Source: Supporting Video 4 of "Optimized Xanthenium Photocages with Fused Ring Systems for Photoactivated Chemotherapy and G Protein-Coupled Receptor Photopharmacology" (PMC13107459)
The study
The authors make light-removable chemical protecting groups (photocages) and attach them to drugs or receptor ligands. Here the ligand is WAY-161503, an agonist of the serotonin 5-HT2C receptor, a Gq-coupled receptor whose activation can be read out by calcium imaging.

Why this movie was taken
To test a caged agonist on live HEK293T cells transiently expressing 5-HT2C receptors. The compound is most likely X600H-WY (5 µM); the sister compound X590-WY cannot be fully excluded. Cells are loaded with Fluo-4, a calcium indicator (brighter when calcium rises), shown in a false-colour intensity scale running from dark blue through purple to red. One confocal field. Predefined points were irradiated at full laser power for 0.5 s each, first at 552 nm, then at 638 nm; the green and red arrows mark these points respectively. Printed labels read "before uncaging" and "after uncaging". Playback is 25x speed; no clock is visible in the frames supplied. The scale bar length is not stated for the movie (50 µm in the related figure).

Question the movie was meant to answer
Does the Fluo-4 signal change after irradiation, and if so where, when and in which cells?

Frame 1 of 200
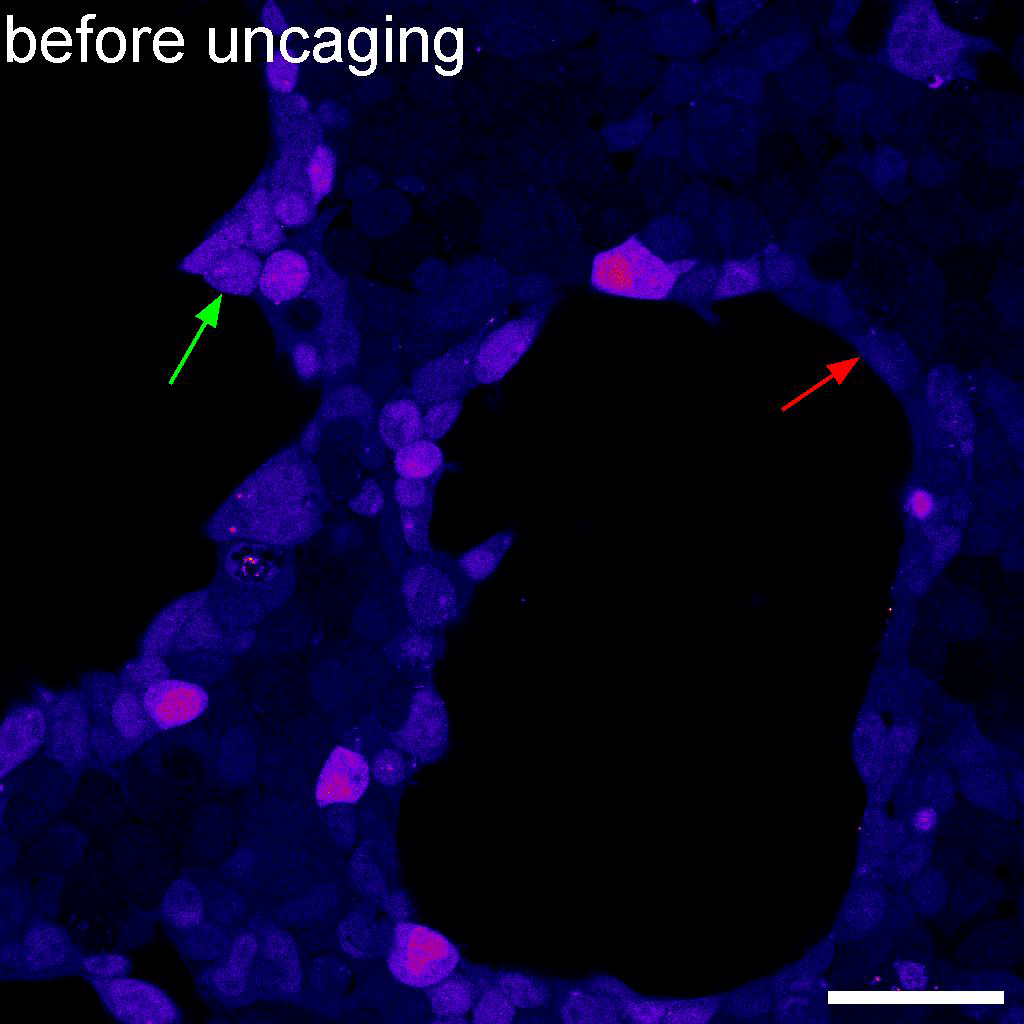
The HEK293T cells form a crowded sheet with large cell-free gaps, and they sit at what looks like resting calcium, with the agonist presumably still caged and their 5-HT2C receptors largely idle. When WAY-161503 binds this receptor, Gq activates phospholipase C-β, which makes IP3; IP3 opens its receptors on the endoplasmic reticulum, and calcium floods the cytosol, where Fluo-4 reports it. Light should cleave the cage and free the agonist, which can then diffuse to neighbouring cells. The experiment asks whether 552 nm light, at a cell cluster bordering one gap, or 638 nm light, at the margin of the other gap, starts that cascade.

Most cells give low Fluo-4 signal, especially deep in the sheet, while those lining the gaps are generally brighter, probably because they took up more dye. A few isolated cells shine strongly, often with a brighter central region that is probably the nucleus, where Fluo-4 often reads higher. They could be heavily loaded, stressed or spontaneously active; one frame cannot separate these. Transient transfection also means that receptor levels should vary, and nothing here marks which cells carry the receptor. Each cell is therefore best judged against its own baseline, and the dim cells at the 638 nm point leave ample room to show a rise.

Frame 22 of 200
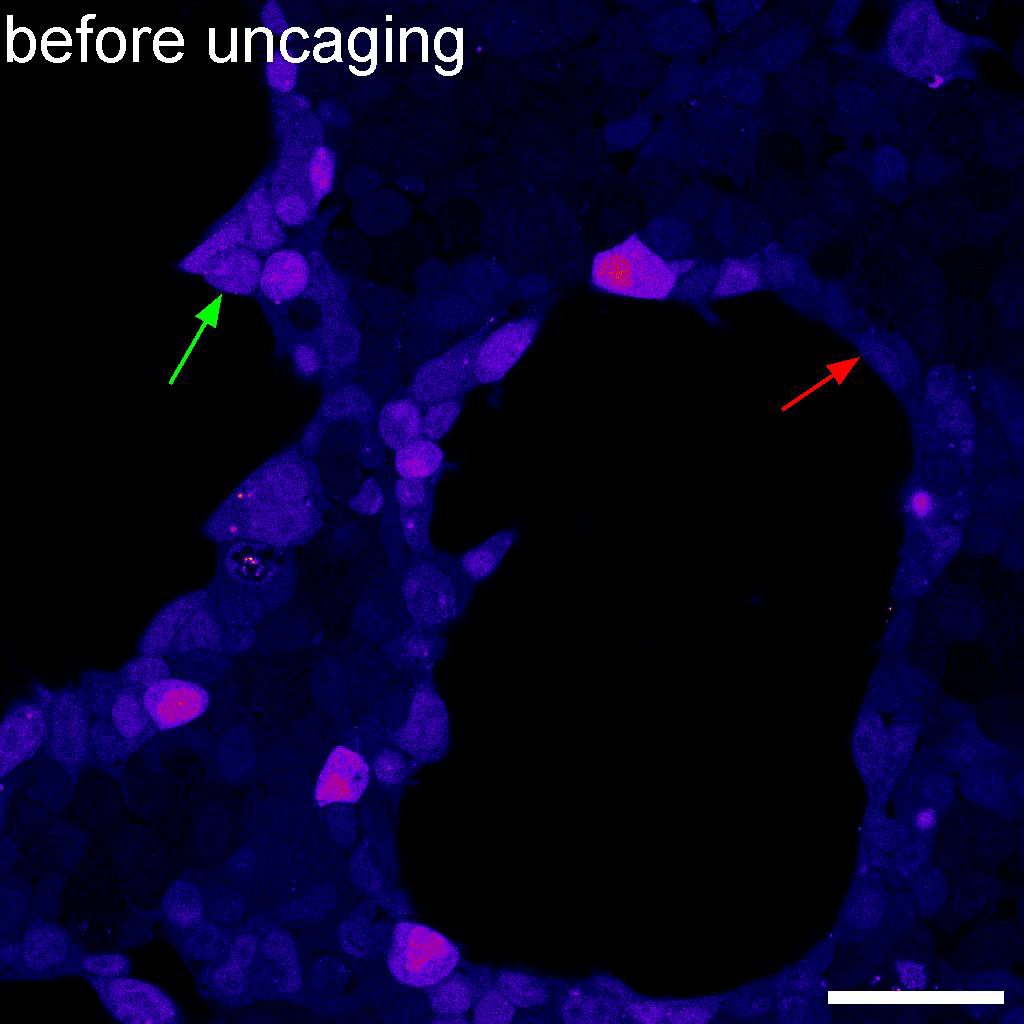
The cells hold a steady resting calcium level through this baseline: none shows a clear rise, at either target point or elsewhere, and each keeps its own Fluo-4 level. If the caged compound is already in the bath, it is not detectably activating 5-HT2C receptors, and the light used to image Fluo-4 is not freeing enough agonist to start the Gq cascade. The frames cannot show that receptors are present and able to respond, so silence alone does not prove the cage is tight.

The few strongly fluorescent cells also stay bright without pulsing. That weakens the idea that they are spontaneously active, since calcium oscillations would make the signal rise and fall; heavy dye loading or lastingly raised calcium in stressed cells fits better. With so little spontaneous activity, a sudden rise beginning near an irradiated point would stand out.

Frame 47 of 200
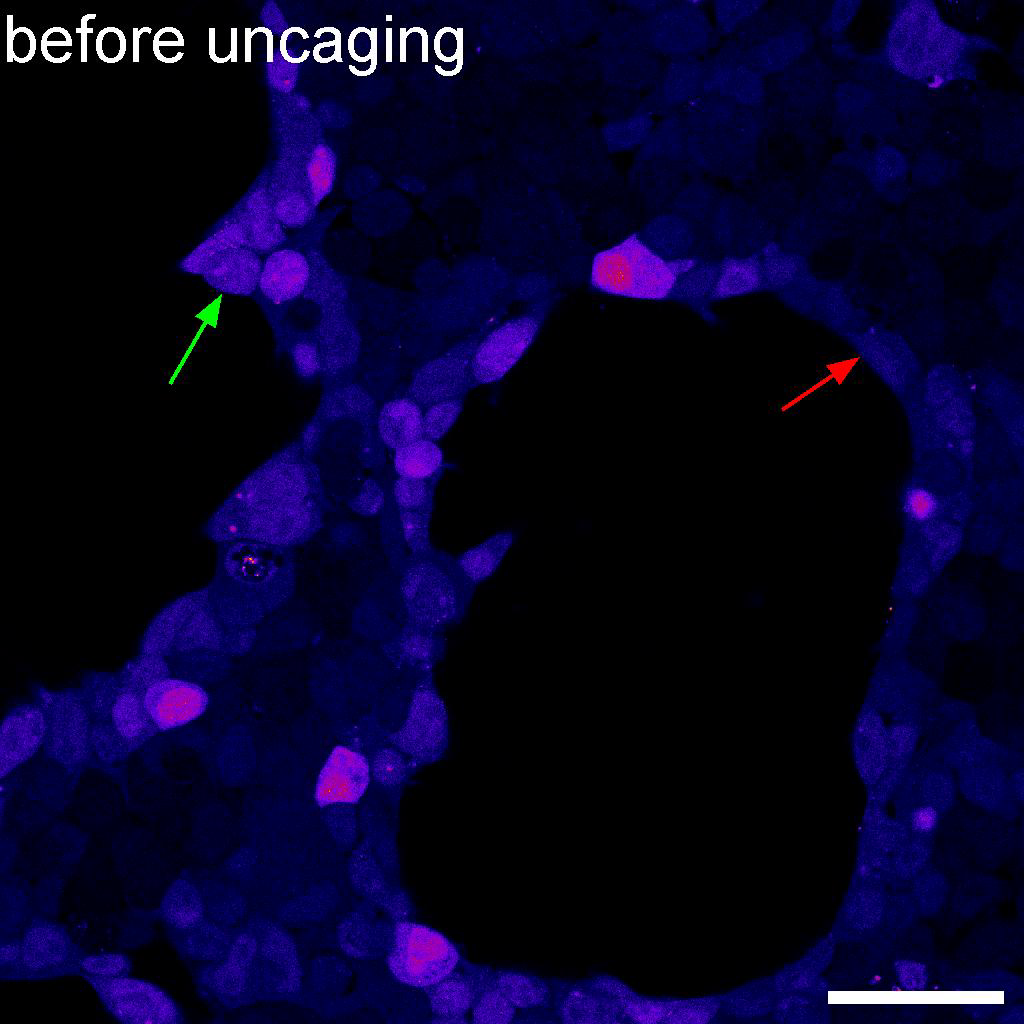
The cells at both target points remain at resting calcium, with no Gq-type response: the label still reads "before uncaging", and each target holds its own level. The longer quiet baseline strengthens the view that imaging light alone is not releasing enough agonist to drive 5-HT2C signalling detectably.

Two untargeted cells do change. A slender cell a few cells from the 552 nm point brightens gradually by about 15% and stays up. An IP3-driven release would usually be faster and larger, so this is more likely a slow calcium drift, or a slight change in shape or focus. Far from both points, a small cell cut by the field edge nearly doubles its Fluo-4 signal over about ten frames, then loses a good part of the rise. That is probably a spontaneous calcium rise, although a cell moving into view cannot be excluded. Because both precede irradiation, they show that single cells in this sheet can brighten without a targeted pulse, and an isolated later rise must be judged against that. The strongly fluorescent cells still do not pulse.

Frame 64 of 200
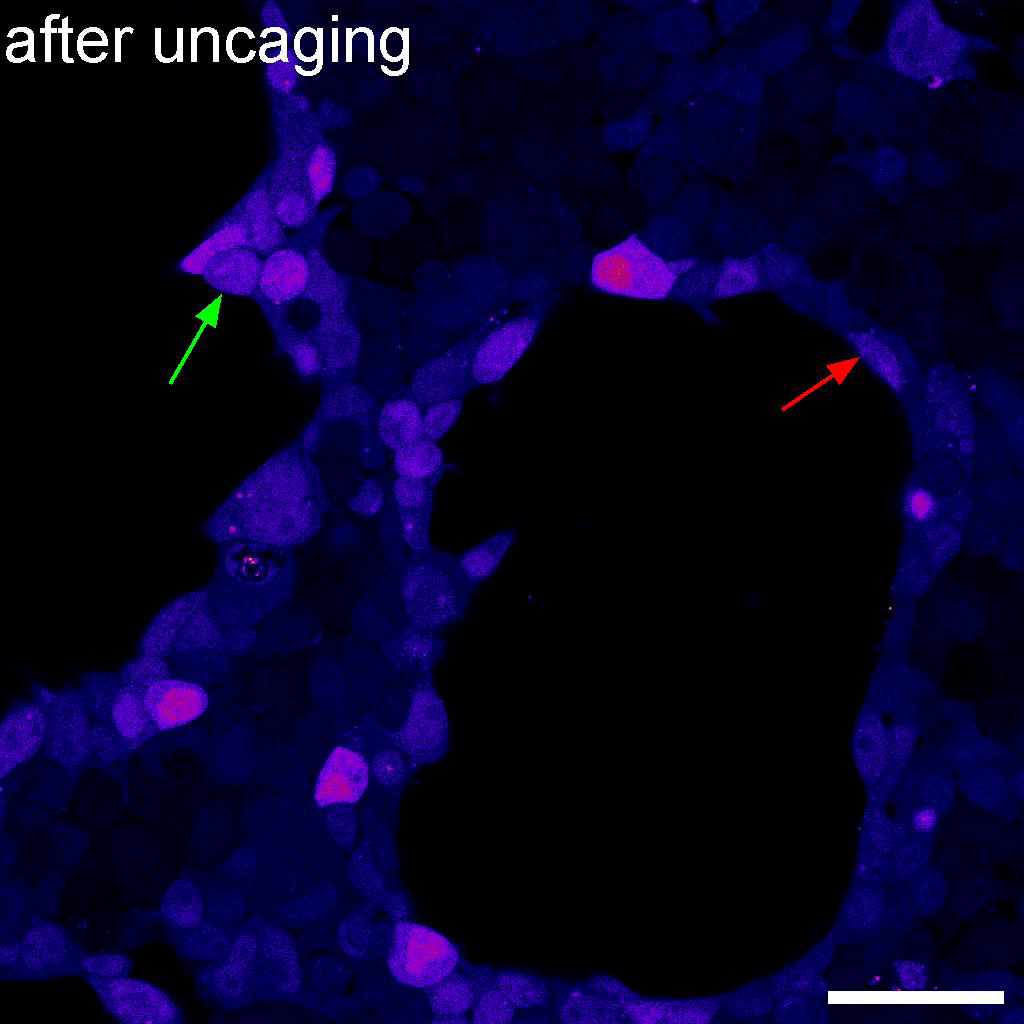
The cells at both target points now raise their calcium, the first change that fits local release of agonist. Both sites start together, within the first frame after the label switches to "after uncaging", so both pulses had probably been delivered by then. At the 552 nm point the tapered cell at the tip of the cluster brightens fastest, by about a third within a few frames; the strip of cells just behind rises more slowly, and the rounded cell at the arrow itself gains only about 15%. The dim, flattened cell at the 638 nm point climbs steadily to about 1.6 times its baseline.

The near-simultaneous start at two distant sites rules against agonist spreading from one to the other, and most cells between them do not brighten; one rounded cell in the bridge between the gaps even dims by about a fifth. The freed WAY-161503 is probably activating 5-HT2C receptors and driving Gq–IP3 calcium release. The modest, sustained rises could mean little agonist or few receptors. Direct light stress at full laser power could also raise calcium locally. With a different, green-light cage on the same agonist, a brief 488 nm pulse without the compound gave no calcium response (PMC10557072), but this movie has no such control at its own wavelengths and dose.

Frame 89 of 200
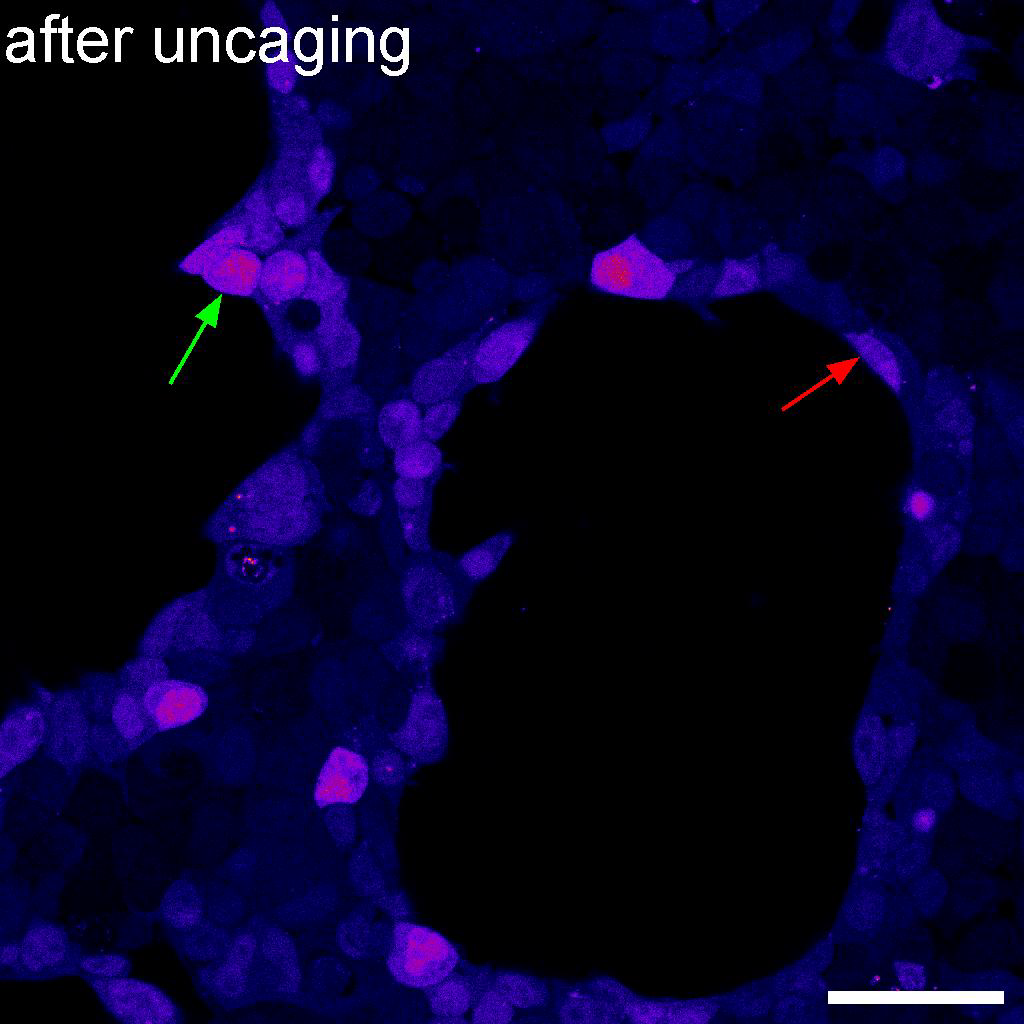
The cells at both irradiated points keep raising their calcium, and each target has now about doubled its own baseline Fluo-4 signal. At the 552 nm point the rounded cell, which lagged behind its tapered neighbour, speeds up about a third of the way through the interval and climbs until its centre matches the brightest cells in the field. The flattened cell at the 638 nm point looks dimmer only because it started dimmer; its rise is slower but its relative gain is as large. The strip behind the 552 nm cluster also climbs, to nearly twice its baseline in its upper part, and flattens by the end, while the tapered cell holds. A dim cell on the near margin of the other gap rises slightly, but most of the sheet stays at baseline, as expected if freed agonist dilutes quickly or few cells carry enough receptor.

A slow, sustained climb is not the sharp spike Gq–IP3 release often gives. Continued 5-HT2C signalling with calcium entry through store-operated channels could prolong it, but calcium leaking into light-damaged cells would look similar. The slender cell that brightened before irradiation now fades below even its starting level, which supports an unrelated change there, in calcium, dye or focus.

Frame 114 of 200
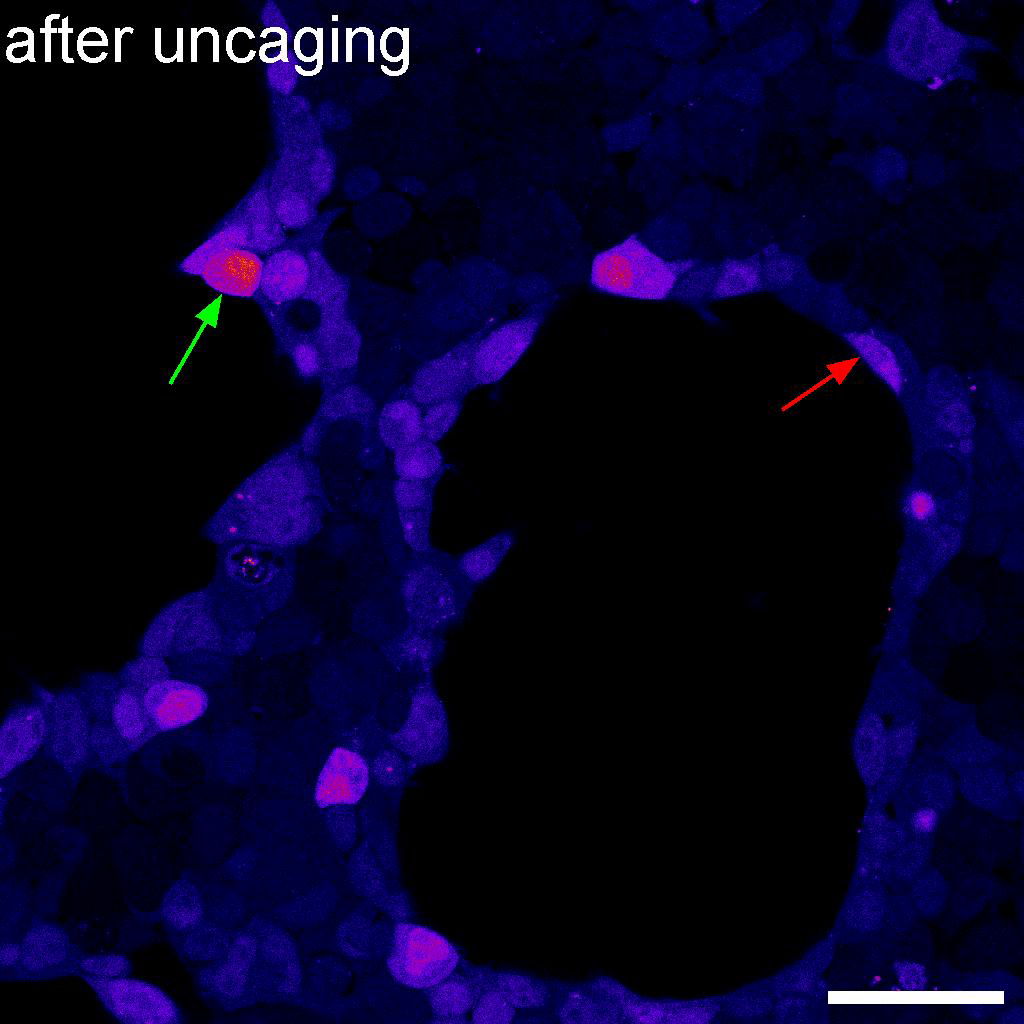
The cell at the 552 nm point now separates from its neighbours: its calcium climbs further, most clearly midway through the interval, then levels off at about 2.7 times baseline, its centre the brightest in the field. The strip behind it turns the other way, with its upper part losing nearly half of its rise soon after the interval begins, while the tapered cell holds. The flattened cell at the 638 nm point edges up only a little, to about 2.2 times baseline.

If the strip responded to released WAY-161503, its fall could reflect agonist diffusing away, receptor desensitisation and calcium pumping; it is larger than the slight fading of untargeted bright cells. The targeted cell's continued rise needs something more local: more receptors, stronger calcium entry after store release, or light damage that impairs clearance. It keeps its dye and outline without obvious blebbing, which argues against gross membrane rupture but not against subtler injury.

Far from both points, a cell at the field edge brightens by about a third over roughly ten frames and then mostly recovers, its neighbours staying quiet. That looks spontaneous, like the event seen before irradiation. A small cell in the bridge between the gaps fades to under half its signal, through dye loss or a move out of focus. No calcium wave crosses the sheet.

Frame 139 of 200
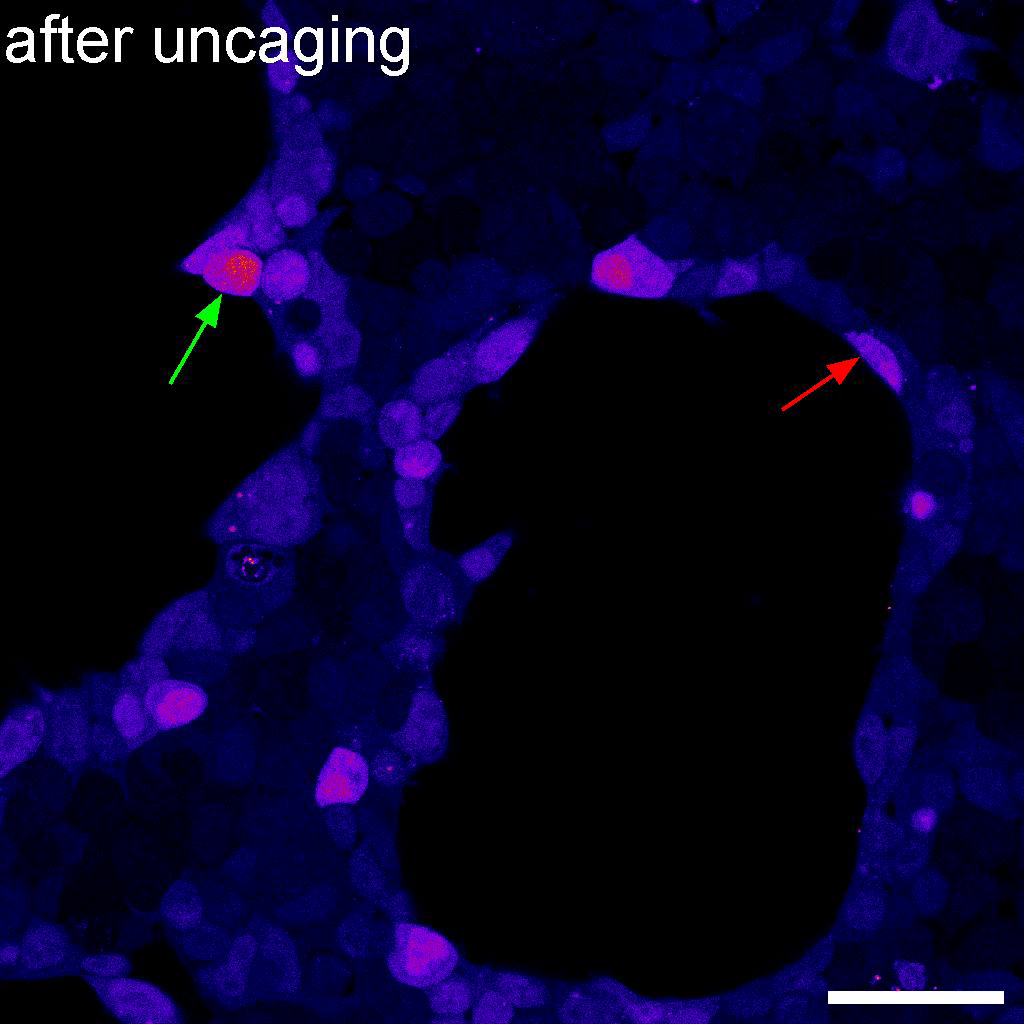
The targeted cell at the 552 nm point has stopped accumulating calcium and now holds a high plateau, about 2.5 times baseline. Its small decline is little more than the fading of untargeted bright cells, so entry or release must be roughly balancing the pumps that clear calcium. Sustained 5-HT2C signalling with store-operated entry could do this, as could a steady leak after light injury. The cell's intact outline and retained dye still show no gross rupture. The flattened cell at the 638 nm point edges higher, to about 2.4 times baseline, while the strip behind the 552 nm cluster goes on recovering.

A rounded cell in the bridge between the two gaps, several cells from the 552 nm point, brightens gradually in the second half of the interval. It is not a new responder: it had dimmed soon after irradiation, and this rise only brings it back to about the level it held before. A slow fluctuation in that cell's calcium or focus is the simplest reading, since agonist arriving late should lift it above its own baseline. In the last frames a dim cell at the field edge, several cells from the 638 nm point, begins to brighten, about doubling a very low signal while its neighbours stay dark.

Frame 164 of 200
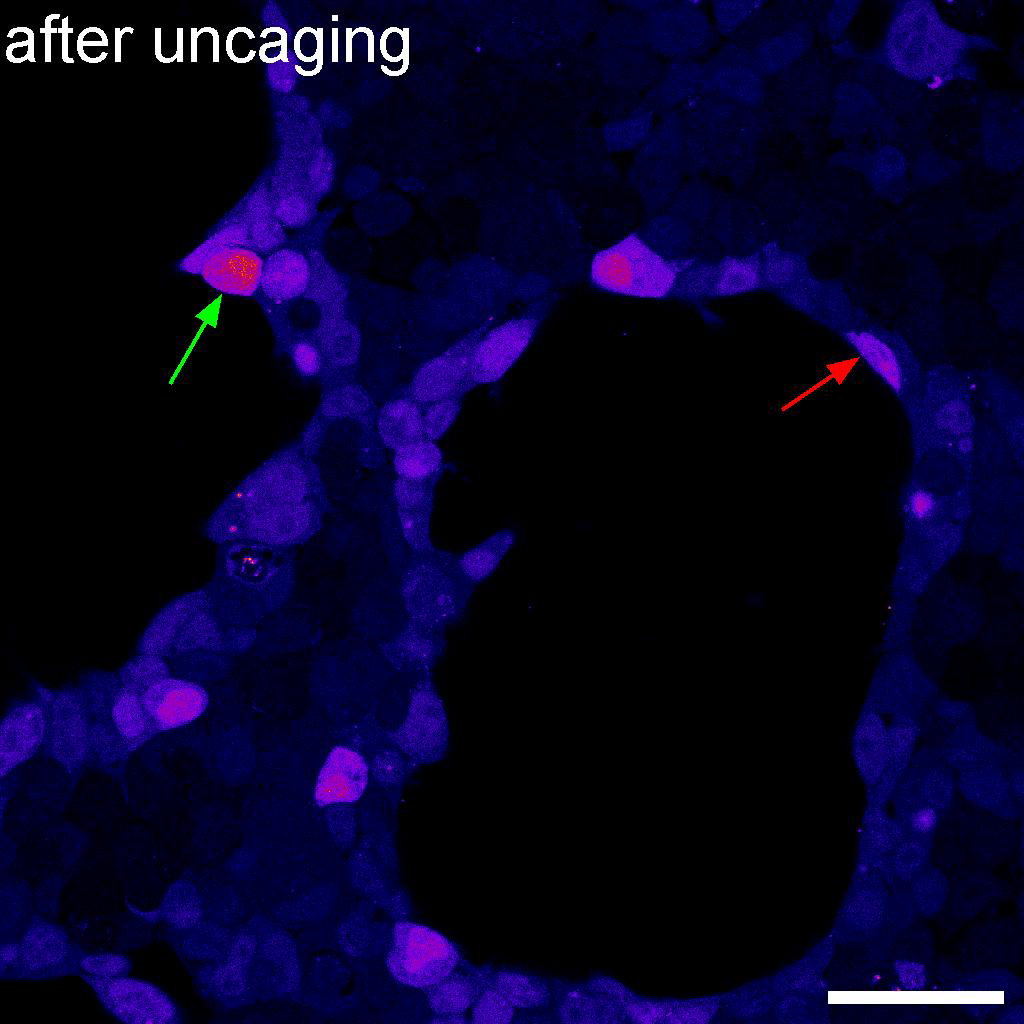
The dim cell at the field edge, several cells away from the 638 nm point, now produces the largest transient of the movie so far. After its slow foot, its Fluo-4 signal more than doubles within about five frames to nearly five times baseline, then decays steadily, halving in about ten frames and nearing baseline only at the end of the interval, while its visible neighbours stay quiet. The fast rise and slower fall suit a burst of store release, probably through IP3 receptors, followed by pumping back. With a related cage on the same agonist, responses were confined to within roughly 100 µm of the irradiated spot (PMC10557072), so diffusing WAY-161503 could be involved; but the cell's lateness and isolation, and similar smaller events elsewhere in the sheet, make a spontaneous transient at least as likely.

The flattened cell at the 638 nm point adds a small, smoother rise that peaks near mid-interval at about 2.7 times baseline and then eases back, so its calcium clearance still works, which argues somewhat against a simple damage leak there. The 552 nm target holds its plateau. A small rounded cell at the gap edge just behind the 552 nm cluster, which has crept up since irradiation, climbs faster to about 1.6 times baseline. The rounded cell in the bridge dims again, which fits a slow fluctuation.

